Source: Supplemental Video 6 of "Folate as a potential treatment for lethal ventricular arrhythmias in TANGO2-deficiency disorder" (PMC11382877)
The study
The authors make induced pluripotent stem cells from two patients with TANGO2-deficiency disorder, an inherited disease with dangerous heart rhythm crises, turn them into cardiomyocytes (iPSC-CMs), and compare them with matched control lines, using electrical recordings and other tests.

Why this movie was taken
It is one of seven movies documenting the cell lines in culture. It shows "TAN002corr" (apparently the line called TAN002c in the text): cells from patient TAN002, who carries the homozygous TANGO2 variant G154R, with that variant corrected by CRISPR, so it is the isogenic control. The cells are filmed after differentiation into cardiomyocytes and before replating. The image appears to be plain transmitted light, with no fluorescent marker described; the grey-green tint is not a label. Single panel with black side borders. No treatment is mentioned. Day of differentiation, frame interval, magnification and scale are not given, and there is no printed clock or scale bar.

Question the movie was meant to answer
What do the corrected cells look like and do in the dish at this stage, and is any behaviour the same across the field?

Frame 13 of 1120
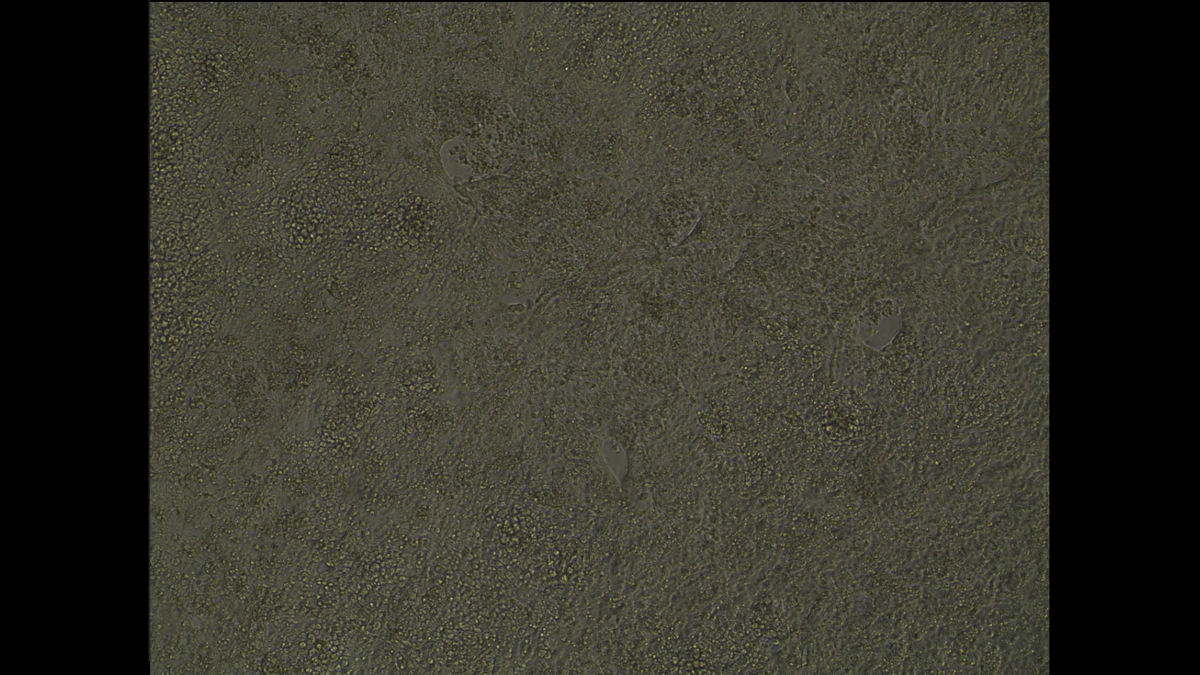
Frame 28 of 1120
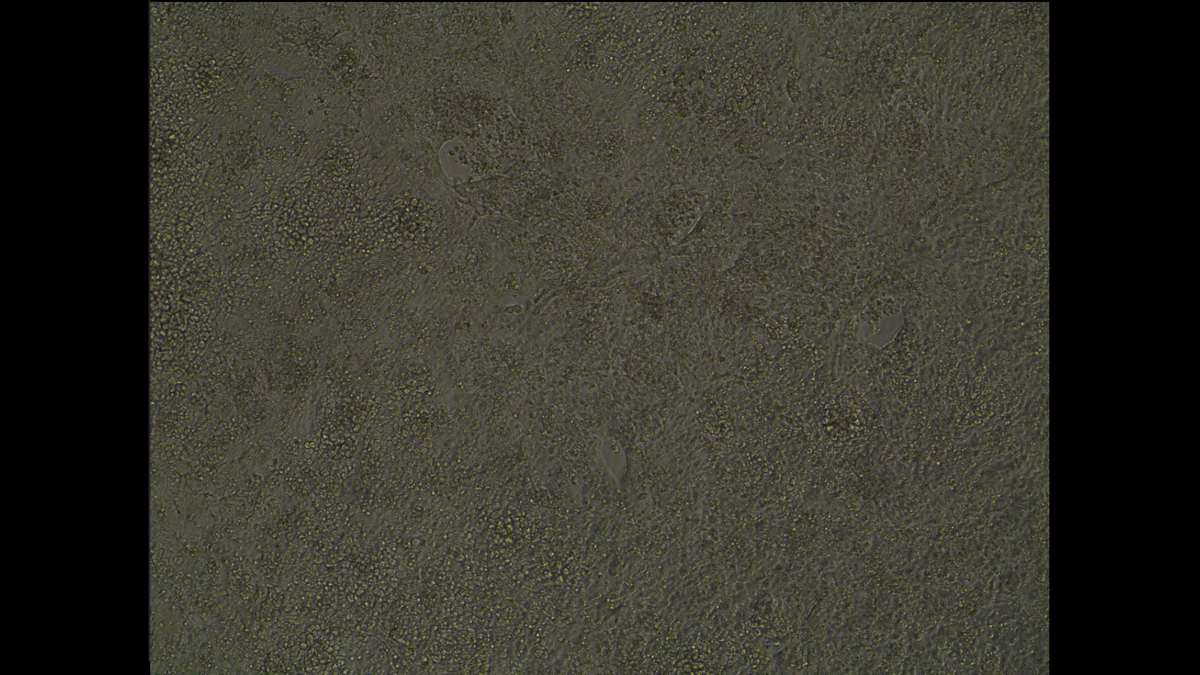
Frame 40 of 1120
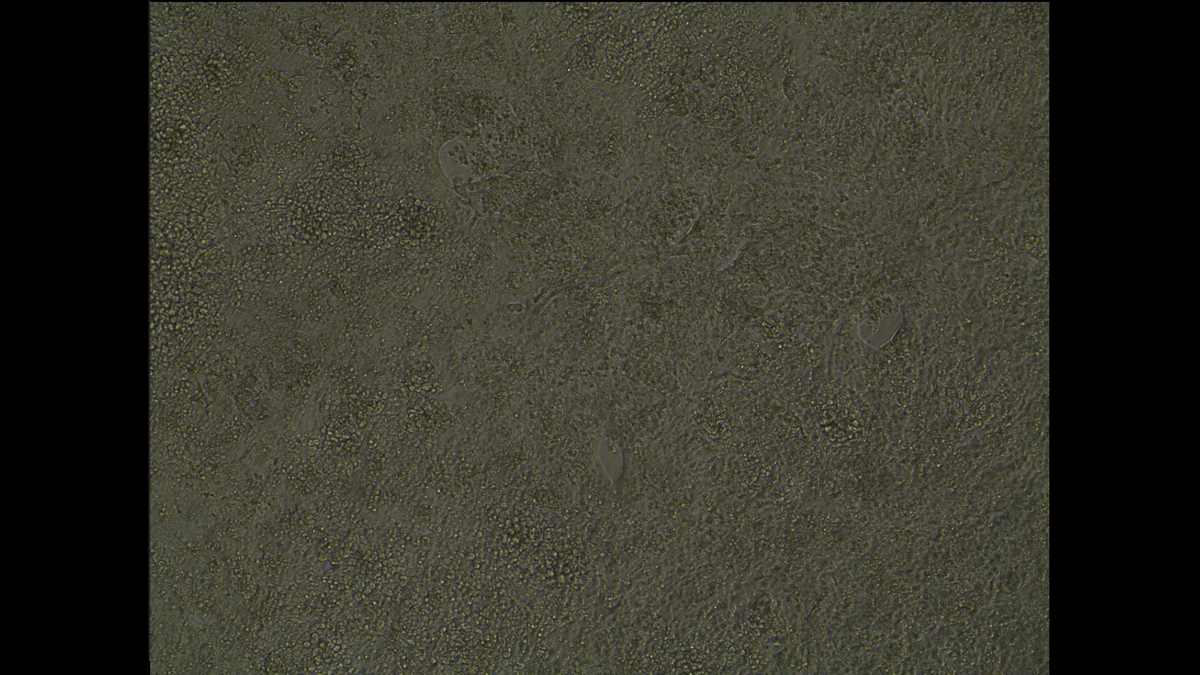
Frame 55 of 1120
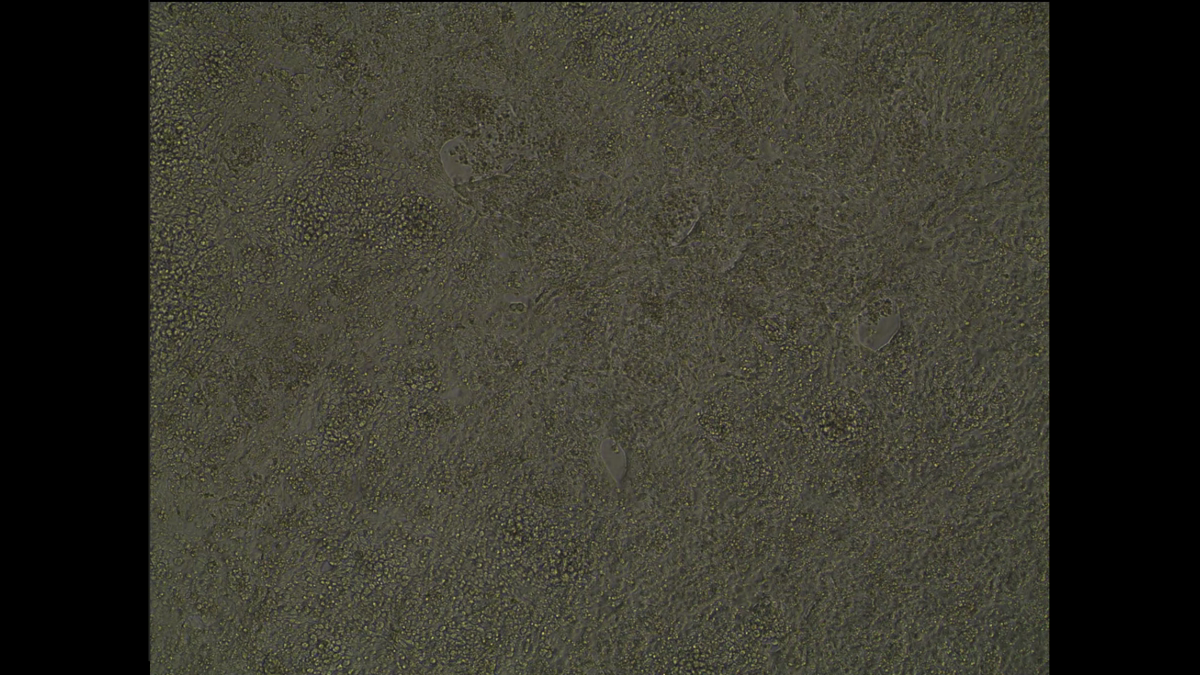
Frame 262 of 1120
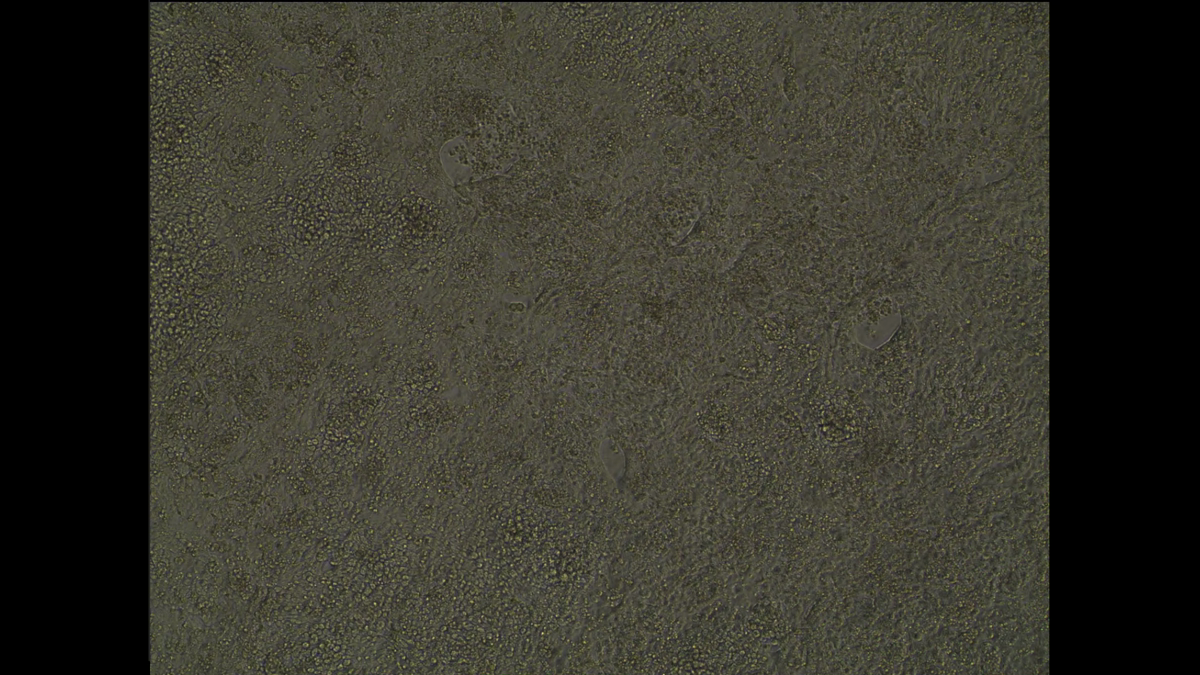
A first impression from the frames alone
Contraction front takes most of a beat to cross, then curls back and meets the next front. In the first beat, the notes place entry at about frame 7, clusters at 23–27, middle at 31–41 and far side at 45–53, followed by a return along the upper sheet. A transit of nearly one cycle plus a curved path resembles re-entry. Against a closed circuit inside the view, the far side and upper sheet alternate while the cluster side stays regular, so the returning wave does not seem to set the next beat. That leaves a steady source beyond the view with slow, curved conduction, or an arm of a larger rotor. A contraction wave that meets its successor every beat could also be a substrate for block, which is worth knowing in a control line used for arrhythmia work.

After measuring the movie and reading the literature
Heart-cell wave curls back and alternates in time
In one movie of gene-corrected human heart cells, each contraction wave takes most of a beat to cross the view and turns back along the top, and on 19 of 19 measured beats its arrival at the far and upper side switches between early and late while the entry side stays regular.

The decisive tests (voltage mapping, a whole-well view, a timed stimulus) cannot be run on this movie. What follows is motion in one movie, at about 8 samples per beat.

In this dish of corrected cells, contraction is not simultaneous. The file repeats each camera image for about 6.8 frames, so I measured the 165 distinct images and folded about 20 beats. One period of about 53.85 file frames explains 88% of displacement variance.

Displacement direction can mislead, because passive tissue is pulled by its neighbours. I therefore timed the local rate of deformation, which has no sign. The wave enters at lower left at about 0.2 beat, passes the clusters at about 0.45 and the centre at about 0.72, and reaches the far right at about 1.0. It turns up to the upper right (about 1.2) and returns along the top (about 1.45), towards the next front. The first reader's path and timings hold. The phase winds once round a point at centre-right in 5 of 5 windows, with no obvious hole there. The upper centre has two activity humps per beat, so the meeting of fronts is less certain than the turn.

This resembles re-entry, but two facts argue against a driving circuit in view. Waves on the left travel inward. And arrival at far right, upper right and upper centre alternates early-late on 19 of 19 beats (p=0.0002, mutual correlation 0.97-0.99), while left and cluster band show none. Against a clean separation, the centre alternates slightly (0.004 beats, p=0.023; 3.1% in displacement size) and a centre-right strip has the opposite sign, perhaps from pulling.

The best reading is an outside source, slow conduction round a functional block, and collision (about 70%). All three are inferred. Whether the source is a pacemaker or a larger circuit is open, and arrhythmia risk was not tested.

Zero of 4 other movies show the stable curl; dense TAN002 and TAN016 dishes show gradients with isolated singularities, and replated TAN002 and TAN002c beat nearly in phase. Alternation was not tested there, and nothing can be said about genotype.

The paper cites the videos only as spontaneous contraction; Figure 3 comes from other wells. The nearest paper opened, PMC5715012, shows motion-imaged spirals in drug-treated human iPSC tissue; PMC4452796 shows spontaneous re-entry in rat cells. PMC7511828 warns that motion can depart from electrical order. What is left is regional timing alternation in one drug-free control sheet: a new case of a known kind.

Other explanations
1. Self-sustaining rotor in view. For: one stable singularity, winding -1; the small centre alternation. Against: inward waves on the left; the alternation of 0.03-0.04 beats does not reach left or cluster band. About 12%.

2. Mechanical tethering as the whole explanation. For: signed maps are patchy, the strong cluster band has negative skew, so the shape test is not decisive, and the opposite-sign strip may be pulling by neighbours. Against: the sign-free peak moves continuously across the field, and elastic pull from the non-alternating left cannot create an every-other-beat delay. About 8%; local distortion is likely.

3. Sampling or codec artefact. Against: two beats are about 15.9 samples, so odd and even beats are sampled almost alike; the same frames give no alternation on the left; replated movies come out in phase. About 3%.

4. Radial spread from one focus. Against: the phase winds a full cycle round the core. About 3%.

5. Arm of a larger rotor outside the view. Very regular rhythm and long transit fit it; nothing excludes it. Counted as one version of the outside source.

The remainder, about 4%, is unassigned.

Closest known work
Nearest: PMC5715012 (opened). Same: motion-based imaging of human iPSC heart tissue showing anchored and meandering spiral re-entry. Differs: re-entry followed the drug E-4031, with unidirectional waves before it, in 3D sheets with mixed cells.

PMC4452796 (opened): spontaneous drug-free re-entry in neonatal rat monolayers on glass by calcium mapping, very stable period, uneven slow conduction along the path. Differs: rat, calcium, true circuit.

PMC7511828 (opened): spontaneous hiPSC-CM sheets in which contraction order need not follow excitation order; the main caution here.

PMC11458432 and PMC4935945 (abstracts only): alternans with spiral waves or wave block in cardiac tissue and models. An earlier iPSC re-entry model (reference 10 of PMC5715012) was not read.

LEFT AS NEW: one drug-free, gene-corrected human control sheet in which the late limb of a curling wave alternates in timing on 19 of 19 beats while the entry side does not. The passages read did not describe this, but the search was short and one relevant paper was not read.

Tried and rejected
- Principal-axis displacement phase: sign ambiguity gave half-cycle jumps; replaced by sign-free strain rate.
- Divergence phase: broadly agrees, but low-amplitude zones and smoothing make it unsafe alone.
- Biphase/skew test for passive stretch: upper right has the brief-contraction shape (skew +0.4, biphase offset +0.2), but the strongest cluster band has negative skew; not decisive.
- Lagrangian brightness and local contrast: too patchy.
- Contraction-size alternans: energy 12% at far right, displacement 3.8% at far right and 3.1% at centre, not significant elsewhere.
- Real speed and rate: no clock or scale.
- Genotype comparison: one movie per condition, so none made.

